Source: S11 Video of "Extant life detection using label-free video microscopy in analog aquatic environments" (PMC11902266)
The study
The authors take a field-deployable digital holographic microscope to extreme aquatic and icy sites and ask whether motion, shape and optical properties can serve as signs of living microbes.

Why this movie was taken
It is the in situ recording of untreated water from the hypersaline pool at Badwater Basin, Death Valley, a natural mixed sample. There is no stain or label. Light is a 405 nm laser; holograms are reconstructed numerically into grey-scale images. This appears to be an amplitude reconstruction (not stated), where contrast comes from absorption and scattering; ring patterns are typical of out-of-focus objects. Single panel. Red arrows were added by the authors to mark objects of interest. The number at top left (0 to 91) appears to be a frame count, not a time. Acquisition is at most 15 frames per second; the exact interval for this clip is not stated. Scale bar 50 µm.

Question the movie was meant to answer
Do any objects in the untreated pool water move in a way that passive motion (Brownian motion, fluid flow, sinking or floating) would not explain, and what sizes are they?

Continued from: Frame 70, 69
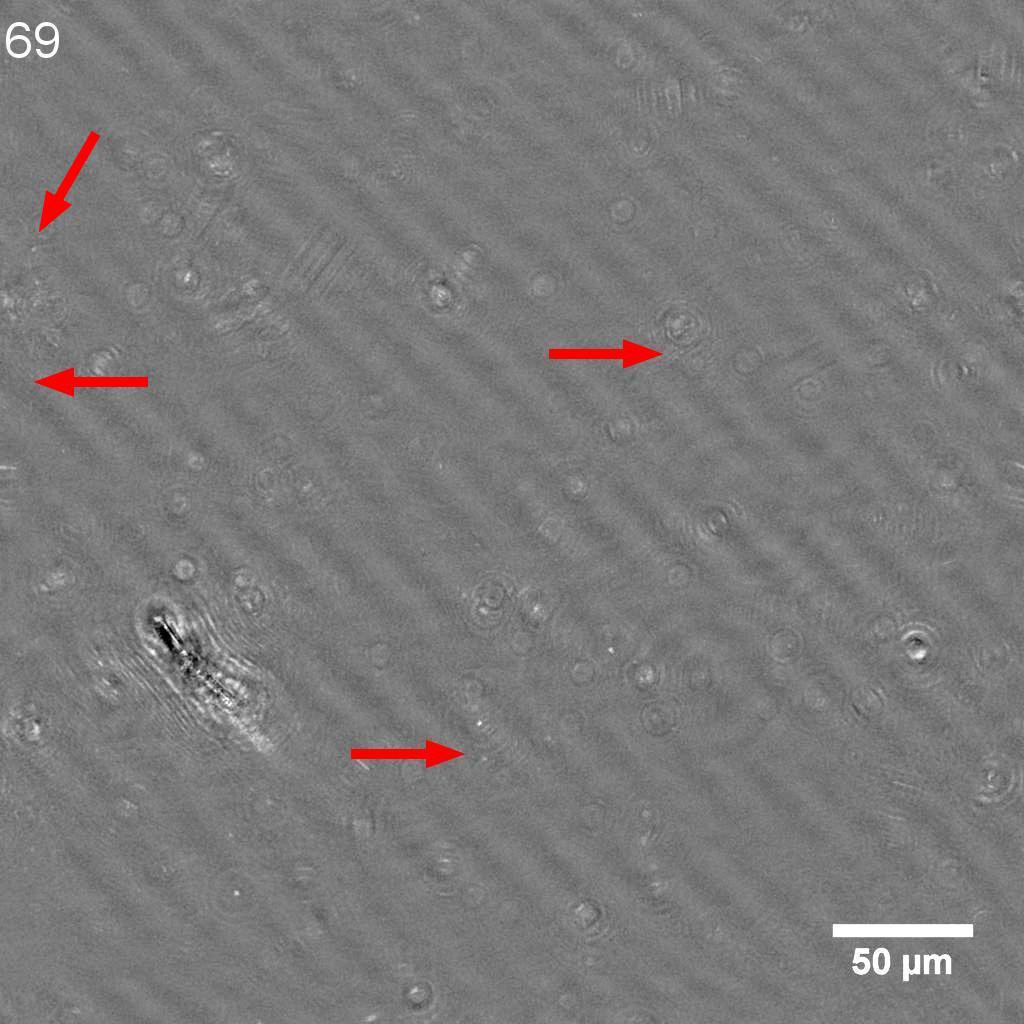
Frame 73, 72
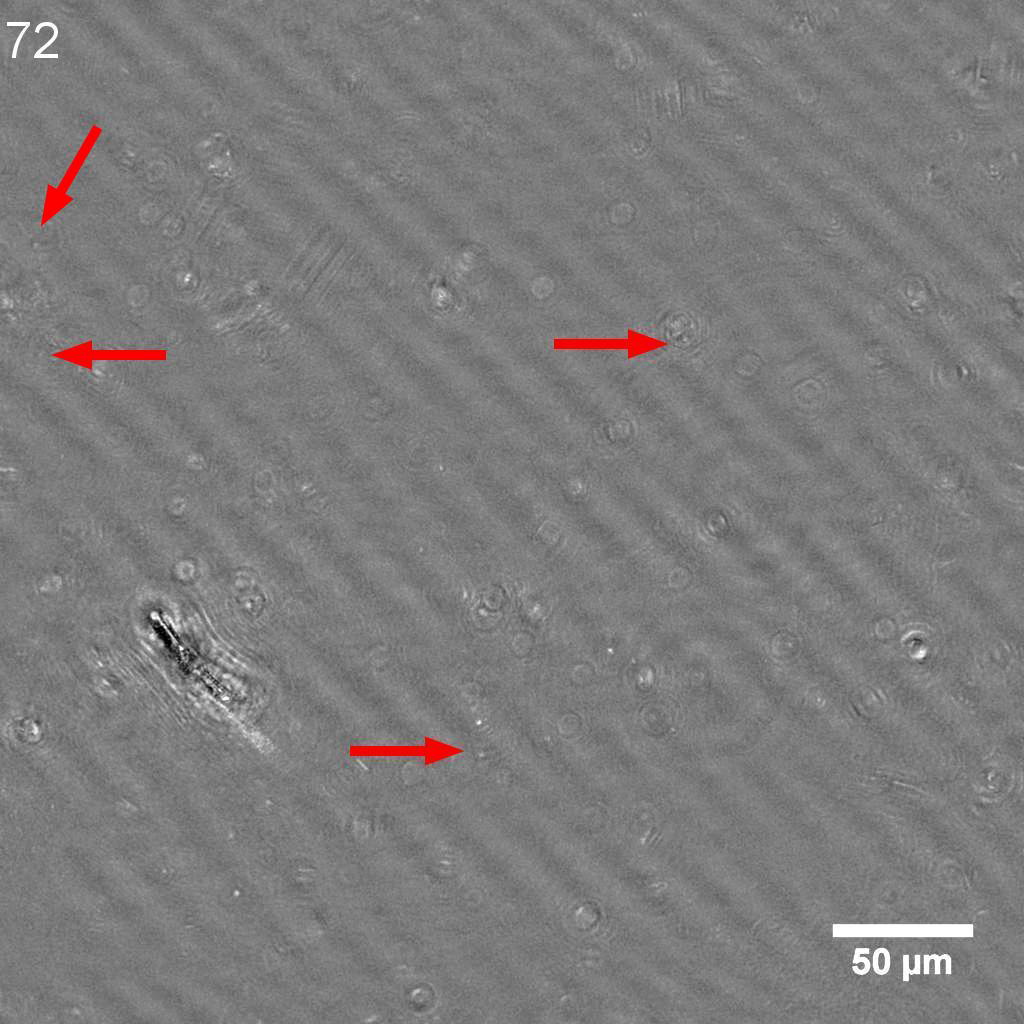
The third speck has turned back against the drift, which makes it a much better swimmer candidate. It retreats about 1.5 µm after its halt, in a smooth movement, while most objects drift less than 1 µm the other way. A faster current could have carried it forward earlier but would not send it back.

The swimmer at the middle arrow continues its run for 4–5 µm, close to its recent faster pace, without reversing. It has now reached the rings of an out-of-focus neighbour and shows as a small spot inside their edge.

The lower speck moves nearly 2 µm, again against the drift, while the sharp specks beside it stay put. The step is small, but it continues the direction it took in the previous interval, which jitter would not favour.

The fourth arrow advances about 12 µm against the drift, but still no body can be seen at its tip, so the frames neither confirm a swimmer nor support a speed.

The elongated body moves on about 2 µm along its axis, in keeping with its steady pace.

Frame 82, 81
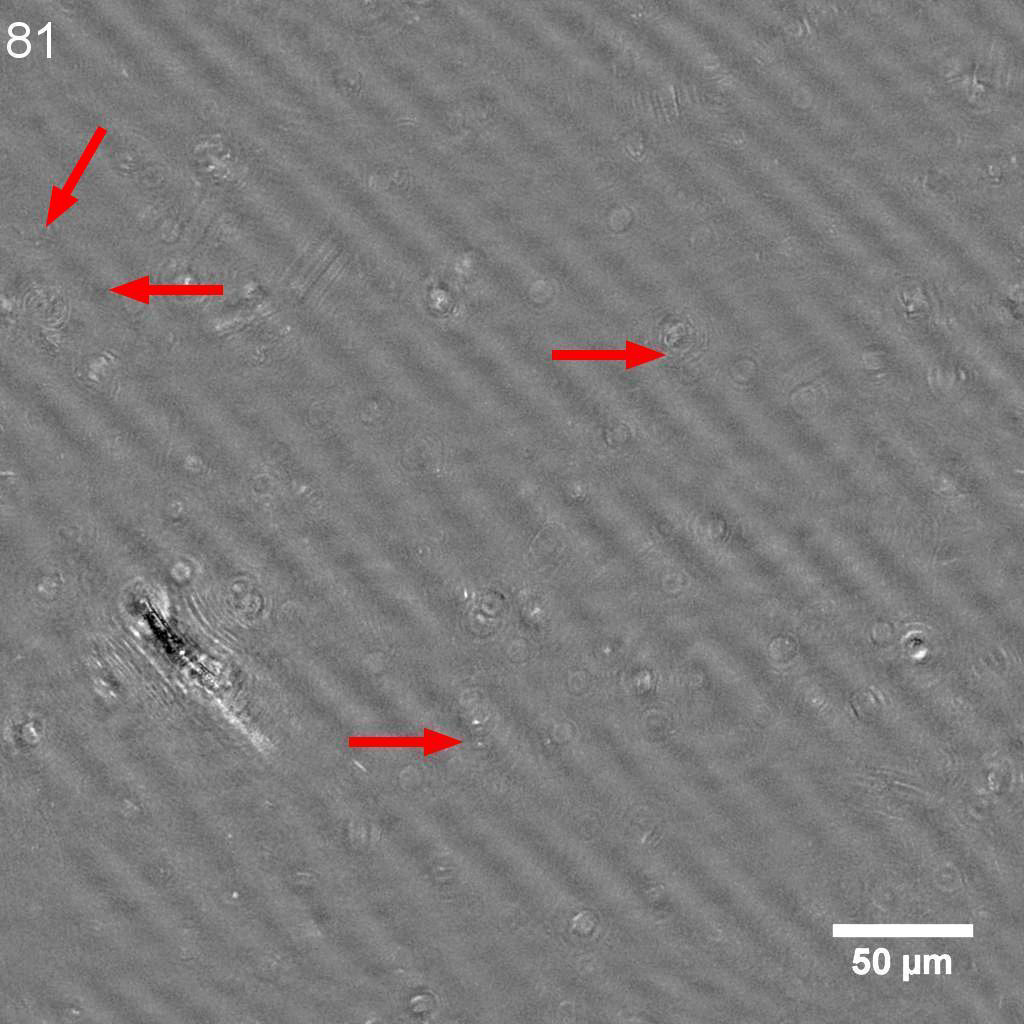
The third speck completes a back-up and sets off again, now one of the clearest signs of self-propulsion here. It retreats another 2–3 µm against the drift until about count 77, pauses, and by count 81 is moving forward once more. A current does not stop, reverse and restart one speck while its neighbours drift on, but a cell switching its motor's direction could do so.

The swimmer at the middle arrow can be followed only to about count 74, when it still shows inside the rings of its neighbour and has almost stopped. After that it is lost among the rings or out of the imaged plane. Its arrow backs up about 4 µm, but the ringed object drifts 3–4 µm the same way, so no reversal can be claimed.

The lower speck moves steadily for nearly 4 µm against the drift, toward a nearly still sharp speck. Holding that course interval after interval favours slow swimming.

The fourth arrow bends gently over about 31 µm, with no visible body at its tip. The elongated body advances 3–4 µm along its axis, and the pale trace left behind it grows longer.

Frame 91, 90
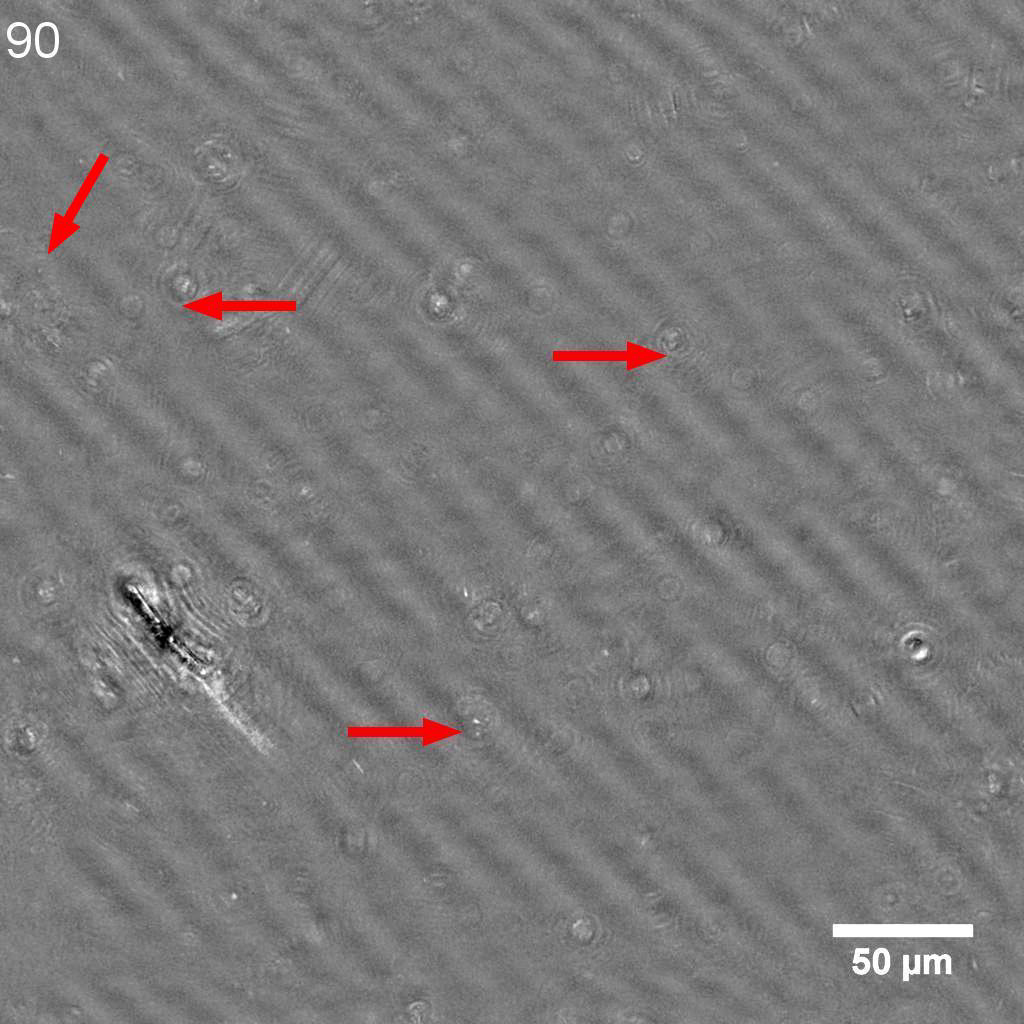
The third speck is running forward again, about 10 µm at an even pace and roughly ten times the typical drift over this interval. Resuming its old course after backing up and pausing fits a cell that reverses its motor far better than transport by a current.

The lower speck creeps nearly 4 µm more against the drift, closing on the sharp speck, which hardly moves. Brownian motion would rarely repeat one direction like this, and water carrying both specks would not bring them together, so slow swimming is now the likeliest reading.

The swimmer at the middle arrow cannot be made out. Its arrow stays beside the ringed object, but no spot is resolved there, so whether it is pausing, has left the plane or lies hidden in the rings is unknown.

The fourth arrow curves, turns sharply and jumps about 13 µm in two counts. No body is visible at its tip and the focus shifts just before the turn, so neither the turn nor the sprint can be read as a cell's behaviour.

The elongated body advances about 6 µm along its axis, while the pale trace behind it stays fixed.

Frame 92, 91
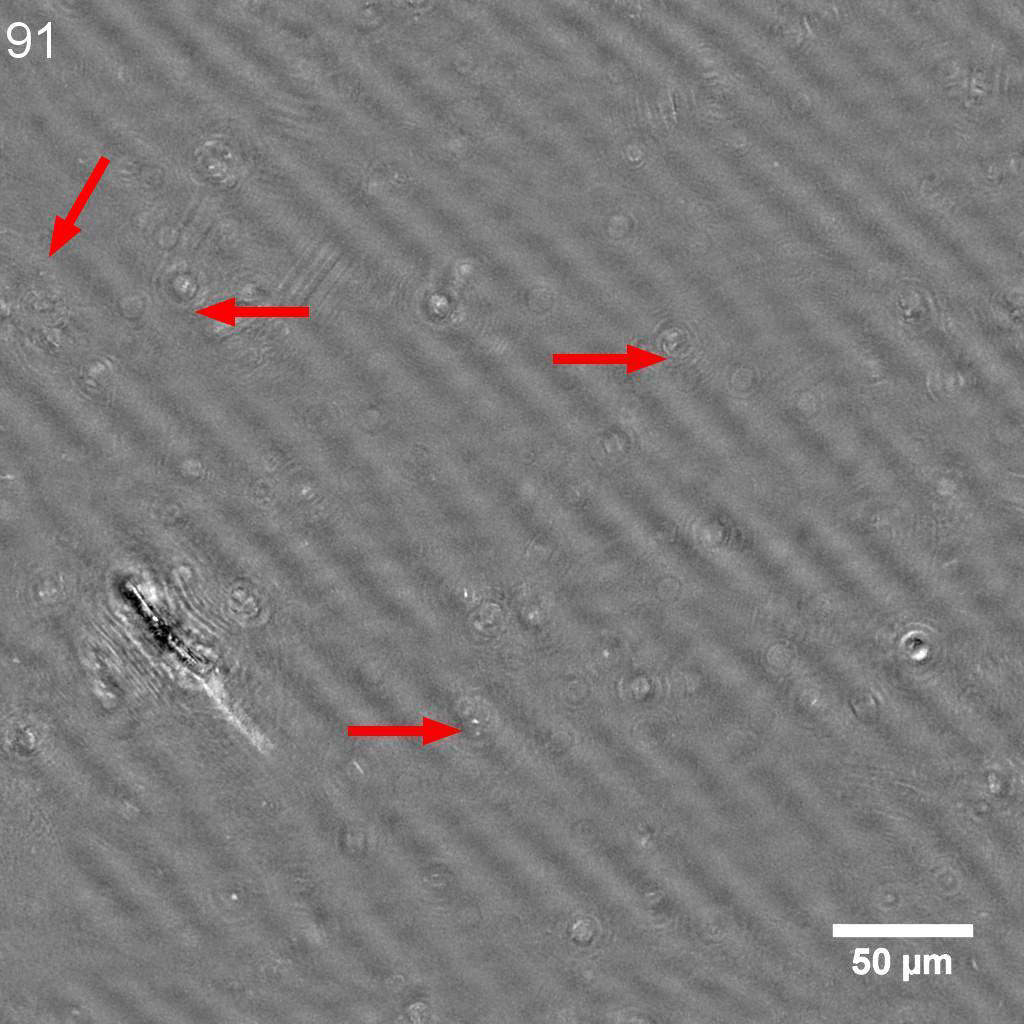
The third speck keeps its resumed forward pace of about 1 µm in this single count, while most of the water's particles hardly shift. The lower speck's movement is within jitter, and the middle swimmer is still not visible beside its ringed neighbour. The fourth arrow moves on about 5 µm with no visible body. The elongated body advances about another micrometre, as its steady pace predicts.

Overall, the middle speck's reversal against the drift remains the clearest sign of self-propulsion in a body about 1–2 µm wide. The third speck's halt, back-up and restart is nearly as strong. The lower speck probably swims slowly, since it went against its still, sharp neighbours for more than 30 counts. The elongated body, about 42 µm long, has travelled along its own axis against the drift throughout, with front and rear moving together, so it very probably drives itself. The fourth object cannot be confirmed from the frames.

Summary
Badwater's brine holds a sparse mix of particles and probable cells, carried slowly in one shared direction at about 0.15 µm per count. Against that drift, some bodies follow courses of their own. The middle speck runs steadily from 0 to 27, retraces its path until about 33, and heads out again, slowing almost to a halt by 43. It then speeds up into a long run across and against the drift, until it is lost in the rings of a neighbour after about 74. The third speck darts sideways at the start, advances with the drift to about 67, backs up against it until about 77, and resumes. The lower speck moves about 23 µm by 52, then turns and creeps about 12 µm against the drift by 91, while sharp specks beside it hardly move. This run, reverse and pause behaviour fits a rotary flagellum or archaellum, though neither is resolved.

The elongated body moves as a whole. It travels about 60 µm along its own axis at a steady 0.7 µm per count, against the drift, with front and rear keeping pace. The fixed pale streak lies ahead of it early and behind it late, so it is probably a background-subtraction trace of its track. The fourth arrow enters at 62 and travels far, but no body can be seen at its tip.

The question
Partly answered: yes, some objects move in ways passive transport does not readily explain, but speeds stay uncertain. The middle speck is the clearest small swimmer, with its reversal at 27–33 and its run at 52–72. The third is a strong candidate because it backs up at 68–77 while its neighbours drift on. The lower speck is a probable slow swimmer. All three appear about 1.3 µm wide, which may be partly optical blur. The elongated body, about 42 µm long, is a strong candidate for gliding or swimming, although floating along its own axis is not fully excluded because the direction of gravity is unknown. The fourth cannot be confirmed or sized.

The frame interval is not stated, and 22 of the 91 steps repeat the previous image. Speeds that assume fifteen counts per second could therefore be too low by about a third, or too high if recording was slower.

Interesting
1. The elongated body's pace would be about 10 µm/s, or up to about 13. Benthic pennate diatoms glide at less than 20 µm/s (PMC11962607), while one gliding cyanobacterial filament averages about 0.5 µm/s (PMC12286601). A diatom on the chamber wall is therefore the better guess. I am confident of the motion, but not of the identity. Tracking its depth and imaging chlorophyll fluorescence would test this.

2. The middle speck retraces its path, which suggests motor switching rather than tumbling. Haloarchaea also run and reverse, but two cultured strains average about 2 µm/s with runs of 12–15 seconds (PMC7478972). At the likely frame rate, this speck is about ten times faster and reverses within about two seconds. A flagellated bacterium is a better guess, with low confidence until the frames are timestamped.

3. The small swimmers differ: the middle speck runs at 1–2 µm per count, the third at about 1, and the lower speck at about 0.4 after its turn. Several kinds of cell may share this brine, or one kind may be in different states. Three-dimensional tracking, a killed-sample control and sequencing of the same water would separate these.

